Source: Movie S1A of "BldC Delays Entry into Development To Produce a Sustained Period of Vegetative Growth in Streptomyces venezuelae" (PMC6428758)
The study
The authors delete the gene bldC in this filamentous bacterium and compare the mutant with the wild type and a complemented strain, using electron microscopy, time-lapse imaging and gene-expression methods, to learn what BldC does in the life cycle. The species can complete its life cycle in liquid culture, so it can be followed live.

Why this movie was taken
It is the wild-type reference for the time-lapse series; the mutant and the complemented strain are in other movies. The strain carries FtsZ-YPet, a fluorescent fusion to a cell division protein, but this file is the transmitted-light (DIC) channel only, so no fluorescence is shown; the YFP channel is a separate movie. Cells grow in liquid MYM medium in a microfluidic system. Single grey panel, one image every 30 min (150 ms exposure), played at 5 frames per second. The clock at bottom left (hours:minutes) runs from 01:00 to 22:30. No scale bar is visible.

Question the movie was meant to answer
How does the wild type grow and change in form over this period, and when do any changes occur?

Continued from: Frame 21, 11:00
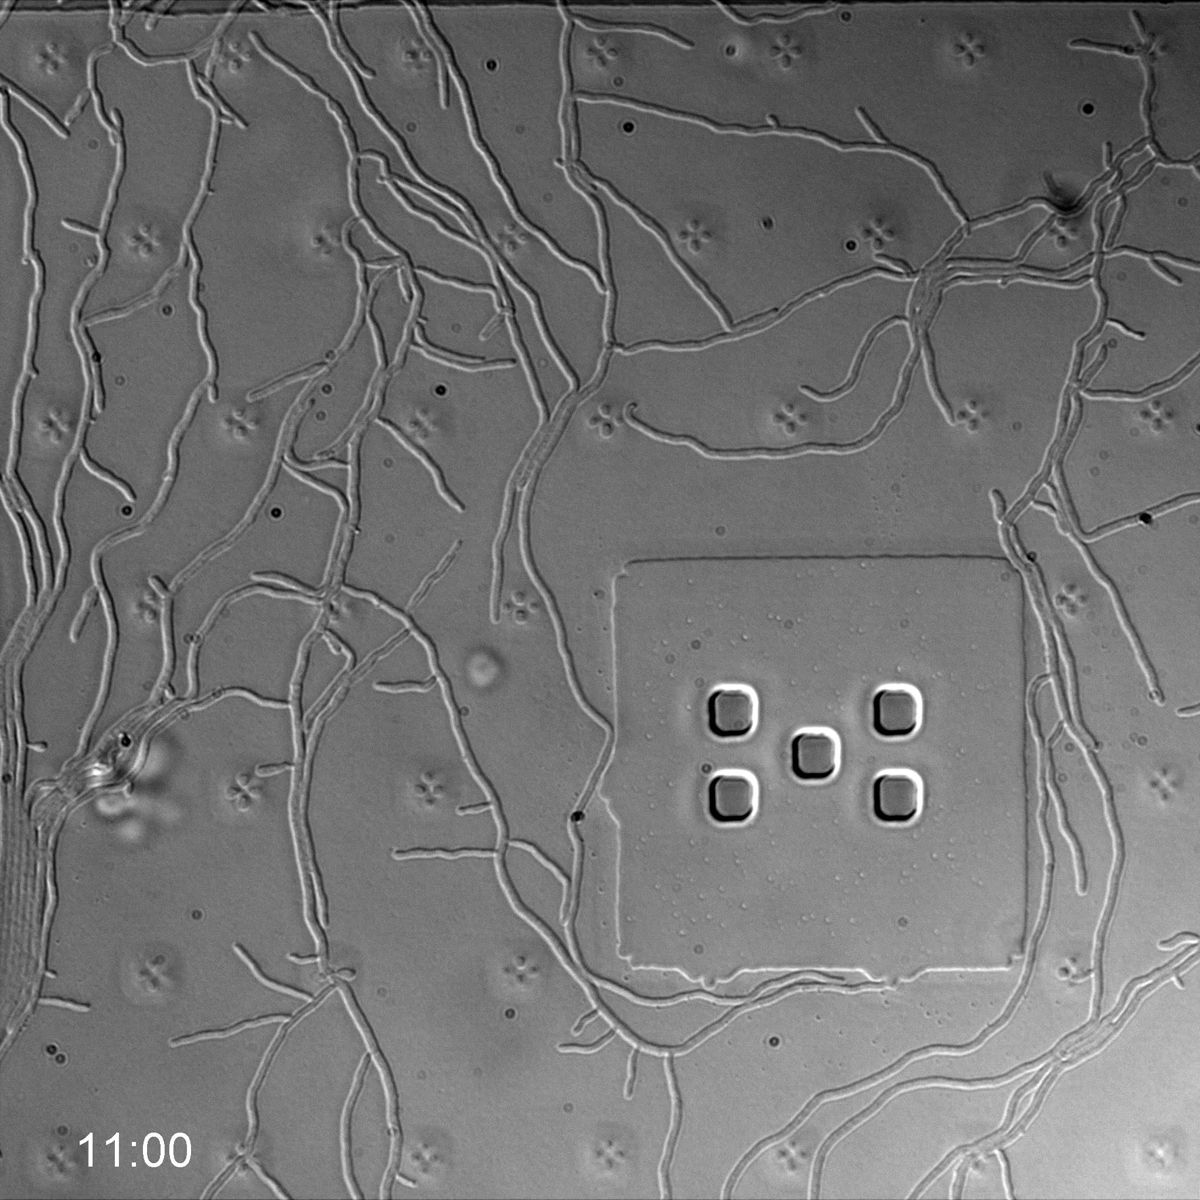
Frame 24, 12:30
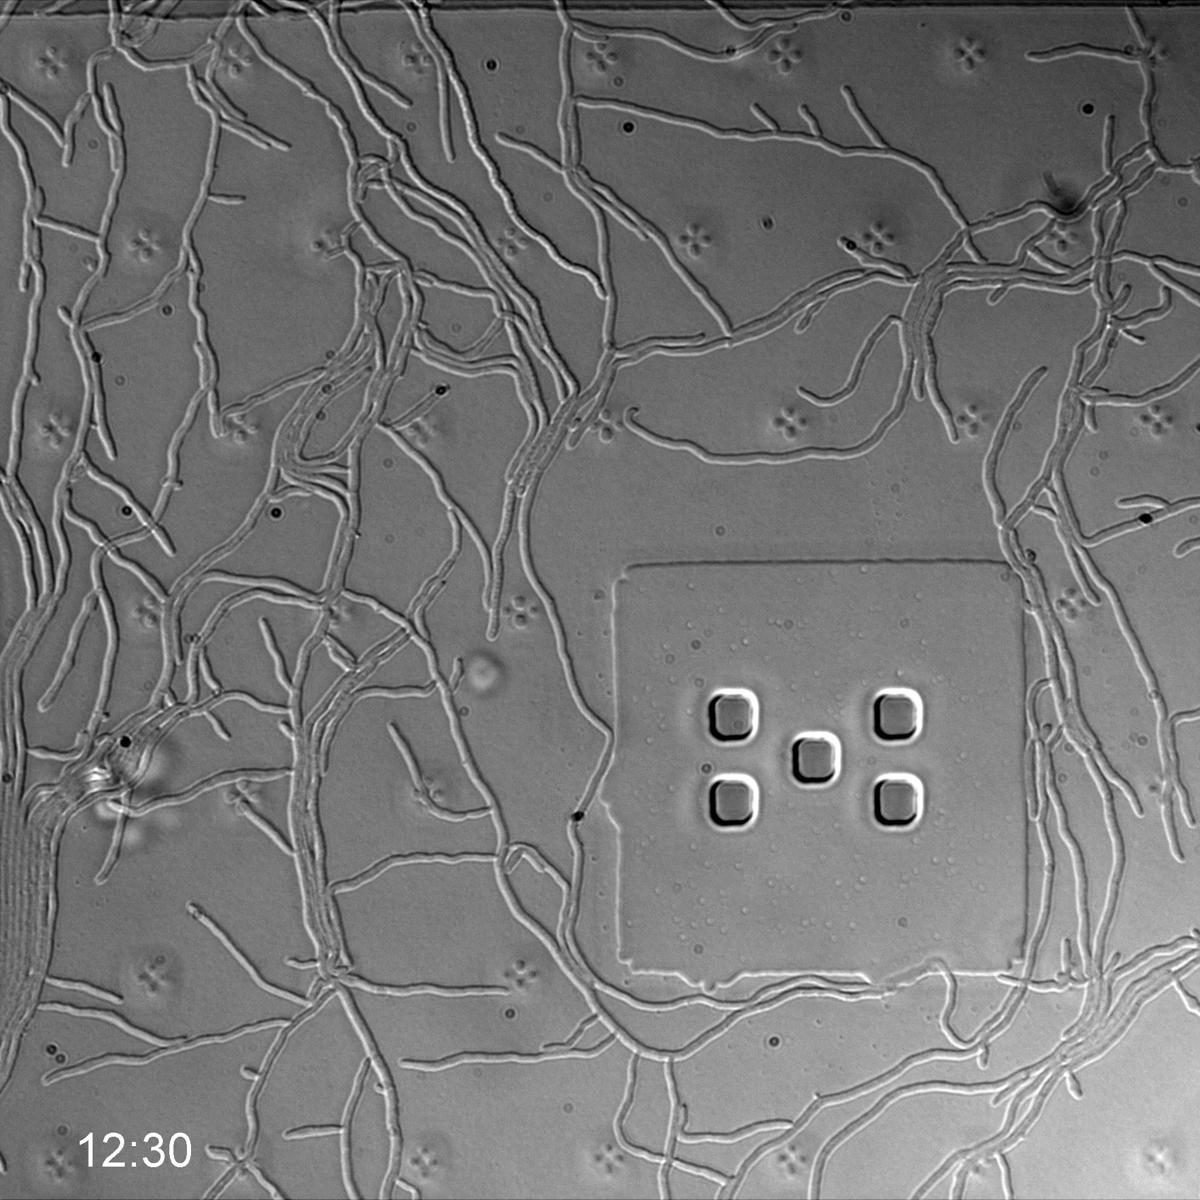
The mycelium now does two things at once: most branches still explore, while the earliest committed hyphae begin to show division in their form. The long hypha descending from the chamber edge and its neighbour become finely cross-banded and slightly wavy by 12:00-12:30, and similar banding appears in the trunk and tip left of the pad. The companion FtsZ-YPet channel shows ladders in these same hyphae, so the bands are probably septa closing between prespore compartments.

Elsewhere branches leave old walls nearly sideways and cross unoccupied medium. At the lower fork, a stub at 11:00 becomes a long branch within 90 minutes. One branch right of the pad extends upward, against the prevailing direction, so flow or confinement biases growth without dictating it. A hypha passing under the pad's lower edge emerges by 12:00 and curves to meet another.

Stopped tips are not all alike. The downward tip left of the pad halts at about 11:30-12:00 with rings already along it, so its arrest is probably developmental. The two curved arms above the pad are also still, but they carry no ladder and their FtsZ-YPet signal is falling, which points to declining activity instead. With side branches thriving nearby, general starvation is unlikely.

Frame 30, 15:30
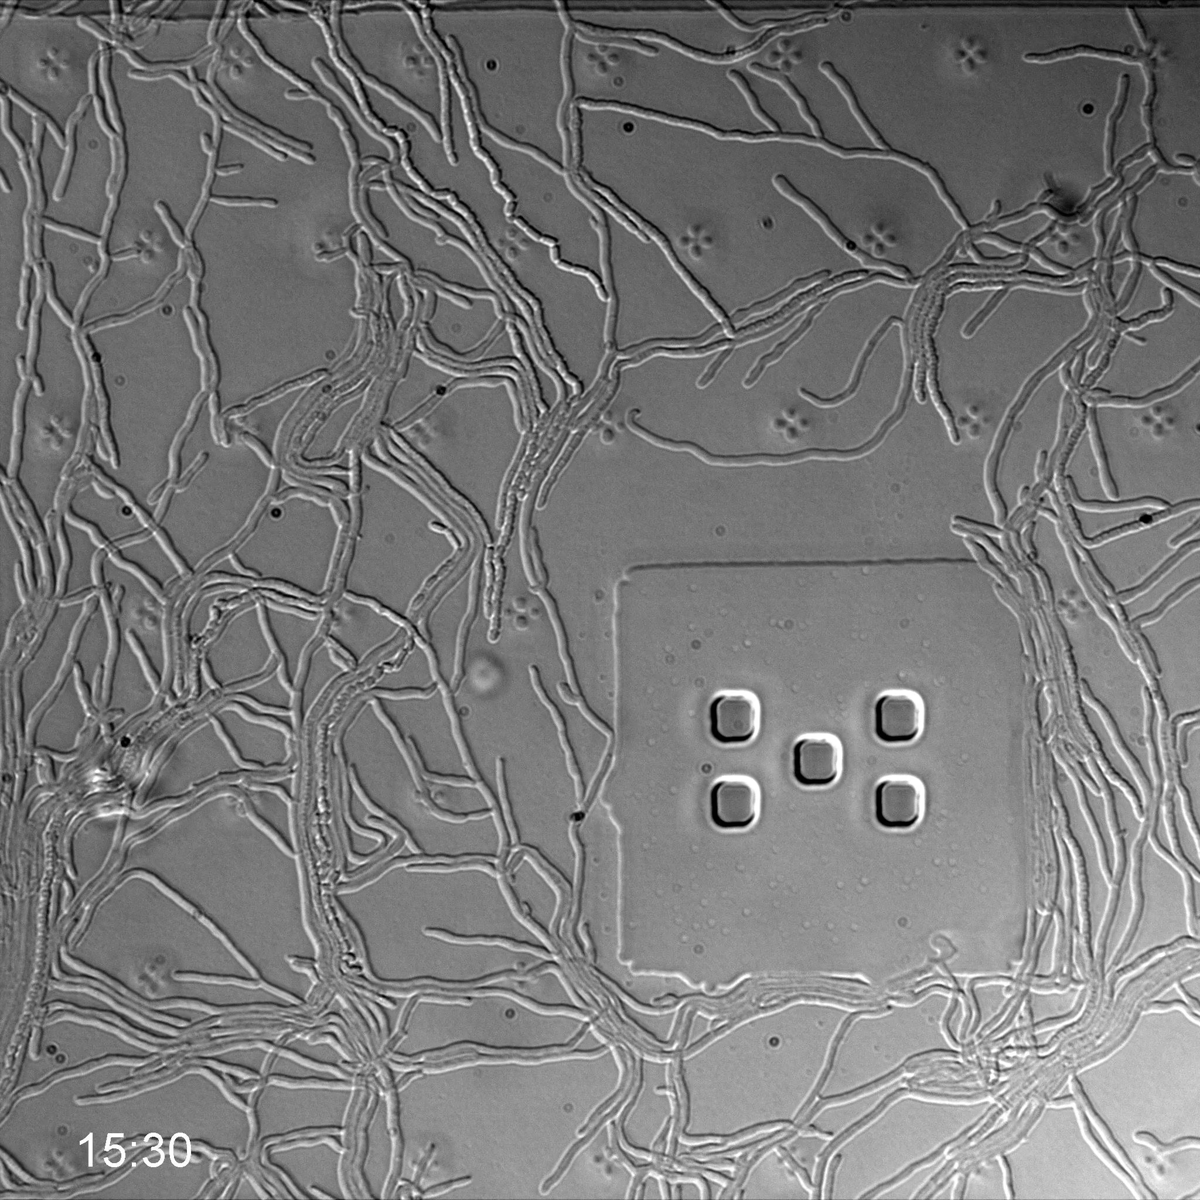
Sporulation-like form is now unmistakable in the earliest hyphae and is spreading, while neighbouring hyphae keep extending. The long hypha descending from the chamber edge, finely banded at 12:30, has clear segments by 13:00, sharp kinks by 14:30 and is now a zigzag of short rods. The stopped tip left of the pad becomes regularly beaded by about 13:30, and one hypha within the trunk below it turns beaded and zigzagged by 14:30-15:00, as does part of the left loop by 15:30. Near-synchronous septation probably divides these filaments into prespore compartments, and the kinks probably form where adjacent compartments part at a septum. The companion FtsZ-YPet channel showed ladders in the edge hypha by 09:30, so visible shape trails ring assembly by roughly three hours or more.

Smooth branches thicken the lower-left and right-hand bundles, but smoothness is a poor test of state: ladders now run through most trunks, including several still smooth in DIC. The two curved arms above the pad have neither beads nor ladder and their signal keeps fading, so arrest alone does not reveal commitment. The switch is therefore set hypha by hypha, even between neighbours sharing medium.

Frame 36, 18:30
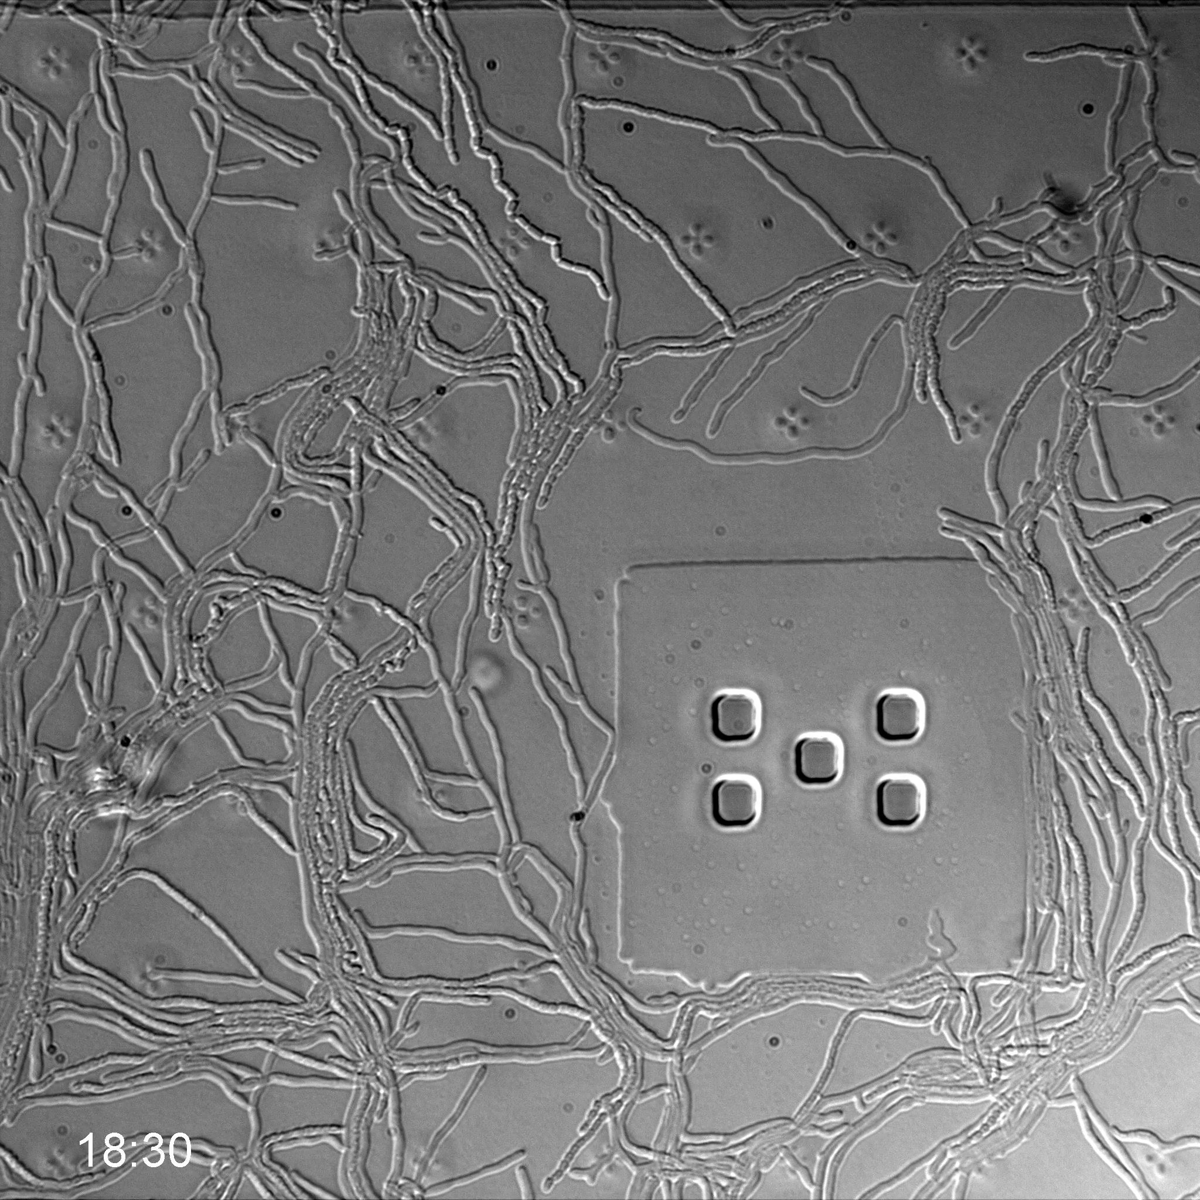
The mycelium is shifting from making new wall at tips to dividing the filaments it already has, and sporulation-like form now spreads well beyond the first hyphae. Beading or fine scalloping now runs along the trunk crossing above the pad, the downward bundle near its right end, the looped hyphae of the left trunk and parts of the right-hand bundle, with little change in their paths. Septation probably splits these into prespore compartments that round up at their junctions. In the companion FtsZ-YPet channel the ring signal peaks at about 16:30, so most ladders have assembled by now. The filaments kinked by 15:30 largely keep their outline and contrast, gaining one new kink by 18:30, which weakens the lysis alternative. No separated spores are visible.

Growth persists only locally and more slowly. One smooth branch above the pad reaches the upper hypha by 18:00 and starts to run along it, two below the trunk lengthen, and a few cross gaps at lower left, but the outgrowth at the pad's lower edge stops by about 16:30. Both curved arms remain smooth and still, and their FtsZ-YPet signal has fallen close to background, so they are probably inactive or dying rather than waiting to sporulate. The spread suggests a shared cue, perhaps nutrient or density related, read at different times by individual hyphae.

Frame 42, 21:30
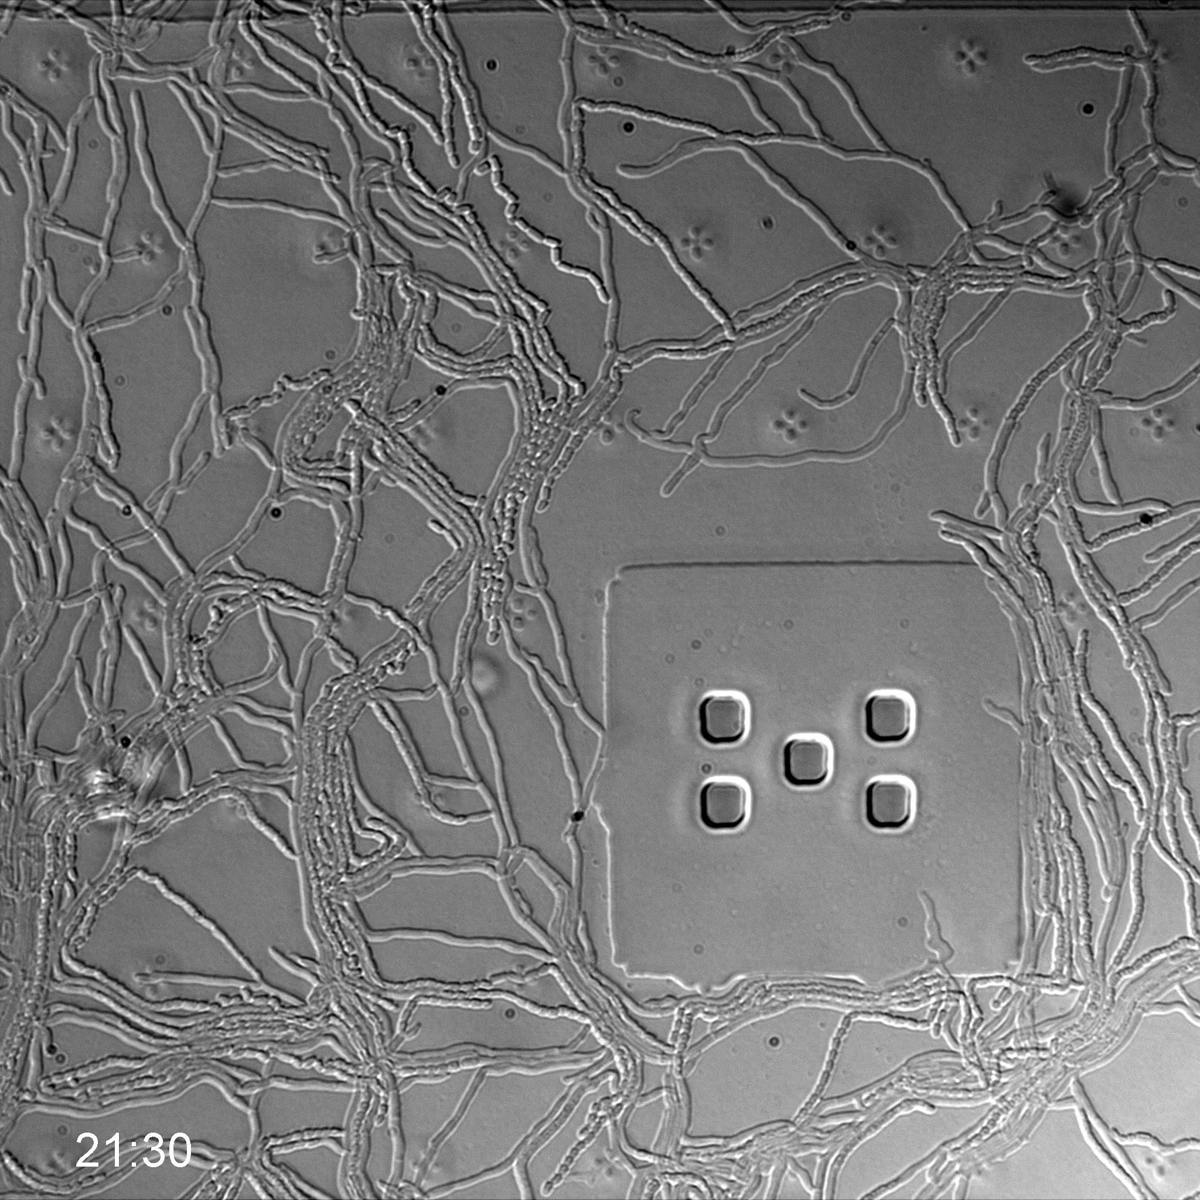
Sporulation is maturing in committed filaments and still recruiting others, as compartments round up and the oldest chain starts to come apart. Beads are more distinct in the crowded trunk left of the pad and its downward tip, while the side hypha beside the left loop and a branch below the pad go from nearly smooth to beaded. The close spacing fits septation into spore-sized units, followed by wall remodelling that rounds and thickens each prespore. The companion FtsZ-YPet signal is falling, as expected when rings disassemble after septation, though bleaching may add to it.

The kinked chain descending from the chamber edge breaks near its upper end between 18:30 and 19:30, with a compartment turned sideways at the gap. A smooth tip grows through the gap from about 20:00, and by 21:30 it reaches the next chain, whose compartments are now displaced too. Growing hyphae probably prise open junctions already weakened by septation. Free spores are not evident.

Some tips still grow. The smooth branch that had reached the upper hypha above the pad leaves its flank and curves away, and one below the trunk meets a curved arm by 19:30 and has crossed it by 20:30. The outgrowth at the pad's lower edge also resumes. Residual nutrients probably still support uncommitted hyphae. Both curved arms remain smooth and still.

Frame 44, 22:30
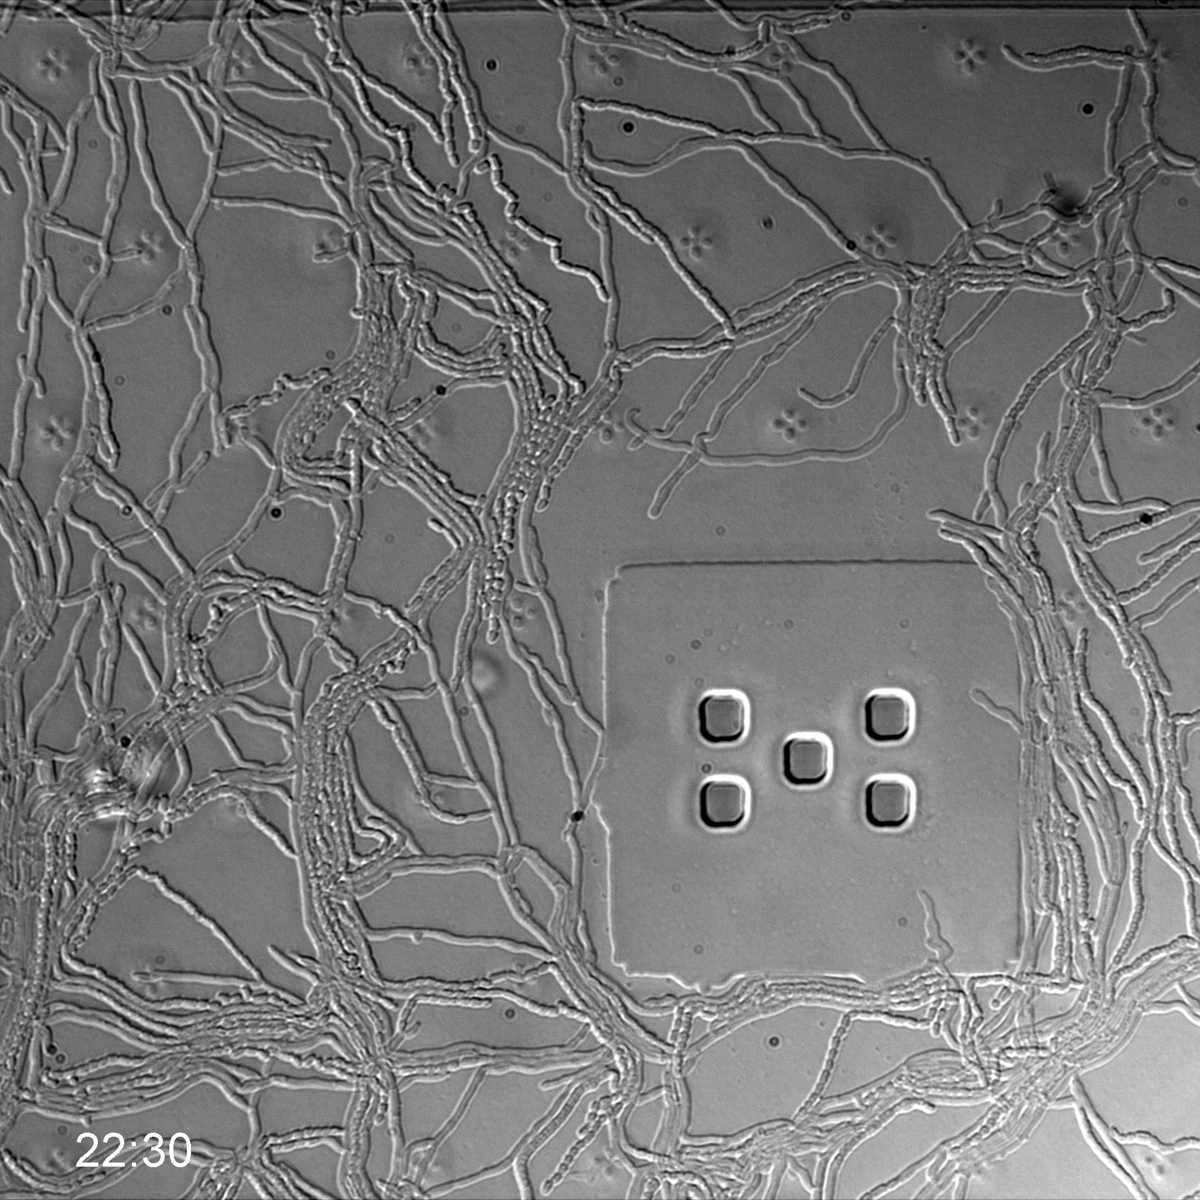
Sporulation and residual growth continue side by side, and the final hour brings little further change. Beaded chains left of the pad keep their positions and spacing, as expected if septation is largely complete there and prespores are now maturing their walls. The first break in the kinked chain does not clearly widen, but a shorter chain beside it buckles and the downward bundle above the pad is jostled apart, so junctions are weakening. No chain visibly disperses into free spores.

A few uncommitted tips still insert wall: the branch beneath the upper hypha reaches the next hypha, the one crossing the curved arm advances, and those beside the pad's right edge and near the chamber's upper right creep forward. Both curved arms remain smooth and still; with almost no FtsZ-YPet left in the companion channel, they are probably inactive or dead.

This wild-type timetable therefore runs from outgrowth at 2-2.5 h, through branching from 5:30, to FtsZ ladders in the first hypha at 9:00-9:30, visible cross-banding at 12:00-12:30 and clear beads or kinks from 13:00-14:30, spreading asynchronously. In other work BldC represses development and so sustains vegetative growth [PMC5859096]. The paper's mutant FtsZ-YPet movie fits: many of its germlings show close-set rings by 02:00-05:00, when this strain has almost none.

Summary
*Streptomyces venezuelae* grows by inserting wall at hyphal tips, then reuses the accumulated filaments by dividing them into spores. Three founders, barely changed at 01:00-01:30, sent out tubes from 02:00-02:30. The leading tip sped up until about 06:30 and only slightly after that. Lateral branches appeared from 05:30, so growth then rose by adding tips. By 11:00-12:30 old walls were branching, and hyphae that met often ran on together as bundles.

The first hyphae became finely cross-banded at 12:00-12:30 and beaded or kinked at 13:00-14:30. By 18:30 this form had spread through several trunks, and beads sharpened up to 22:30, while a few smooth branches still extended. The companion FtsZ-YPet channel shows why: ring ladders were in one of these hyphae by 09:00-09:30, in several by 11:00, and their total signal peaked at about 16:30. The bands and beads are therefore septation into prespore compartments, and shape trails ring assembly by about three hours. The oldest chain broke between 18:30 and 19:30, but no free spores dispersed, so the cycle did not visibly close.

In other work, DivIVA organises tip growth and BldC represses development [PMC5859096].

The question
Largely answered. Growth is clear: outgrowth at 2-2.5 h, branching from 05:30, and a dense mycelium by 12:30 (frames 01:00, 08:00 and 11:00). The change in form is also visible: smooth outlines at 11:00, cross-banding from 12:00-12:30, distinct beads or kinks by 13:00-14:30, and many beaded hyphae at 18:30 and 22:30. The wild type therefore has a vegetative phase of about 9 h before its first ladder, then sporulates asynchronously over many hours, with some hyphae still smooth at the end.

DIC alone dates the switch late, because smooth hyphae can already carry ladders. Half-hour sampling and crowding limit precision, and spore release was not seen. In the paper's *bldC* mutant FtsZ-YPet movie many germlings show close-set rings by 02:00-05:00, which fits loss of a repressor; starting material and crowding differ between fields, and the complemented strain was not compared here.

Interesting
1. Tips stop as FtsZ ladders form, hours before beads show: the first laddered hypha advanced no further after 09:30, and the tip left of the pad stopped at 11:30-12:00 with rings along it, then beaded by about 13:30. This matches arrest at Z-ring formation in other work [PMC4852455]. Fairly sure, from few hyphae. Test: image DivIVA and FtsZ fusions together at short intervals to see which changes first.

2. The long curved arm above the pad nearly stops by 08:00-09:30, never forms a ladder or beads, and loses most of its FtsZ-YPet signal by 17:30, with a modest loss of DIC contrast later. The shorter hooked arm behaves similarly. They have probably become inactive or died rather than waiting to sporulate. Moderate confidence; protein turnover with bleaching is an alternative. Test: a permeability dye plus a stable cytoplasmic fluorescent protein.

3. A branch above the pad crosses that arm by 20:30 and keeps growing to 22:30 with only sparse rings, near beaded hyphae, and another smooth tip grows through the broken chain. Sure of the growth; the cause is unknown. Commitment may be set per compartment, or by hyphal age. Test: track a sporulation-promoter reporter by lineage while shifting the medium.

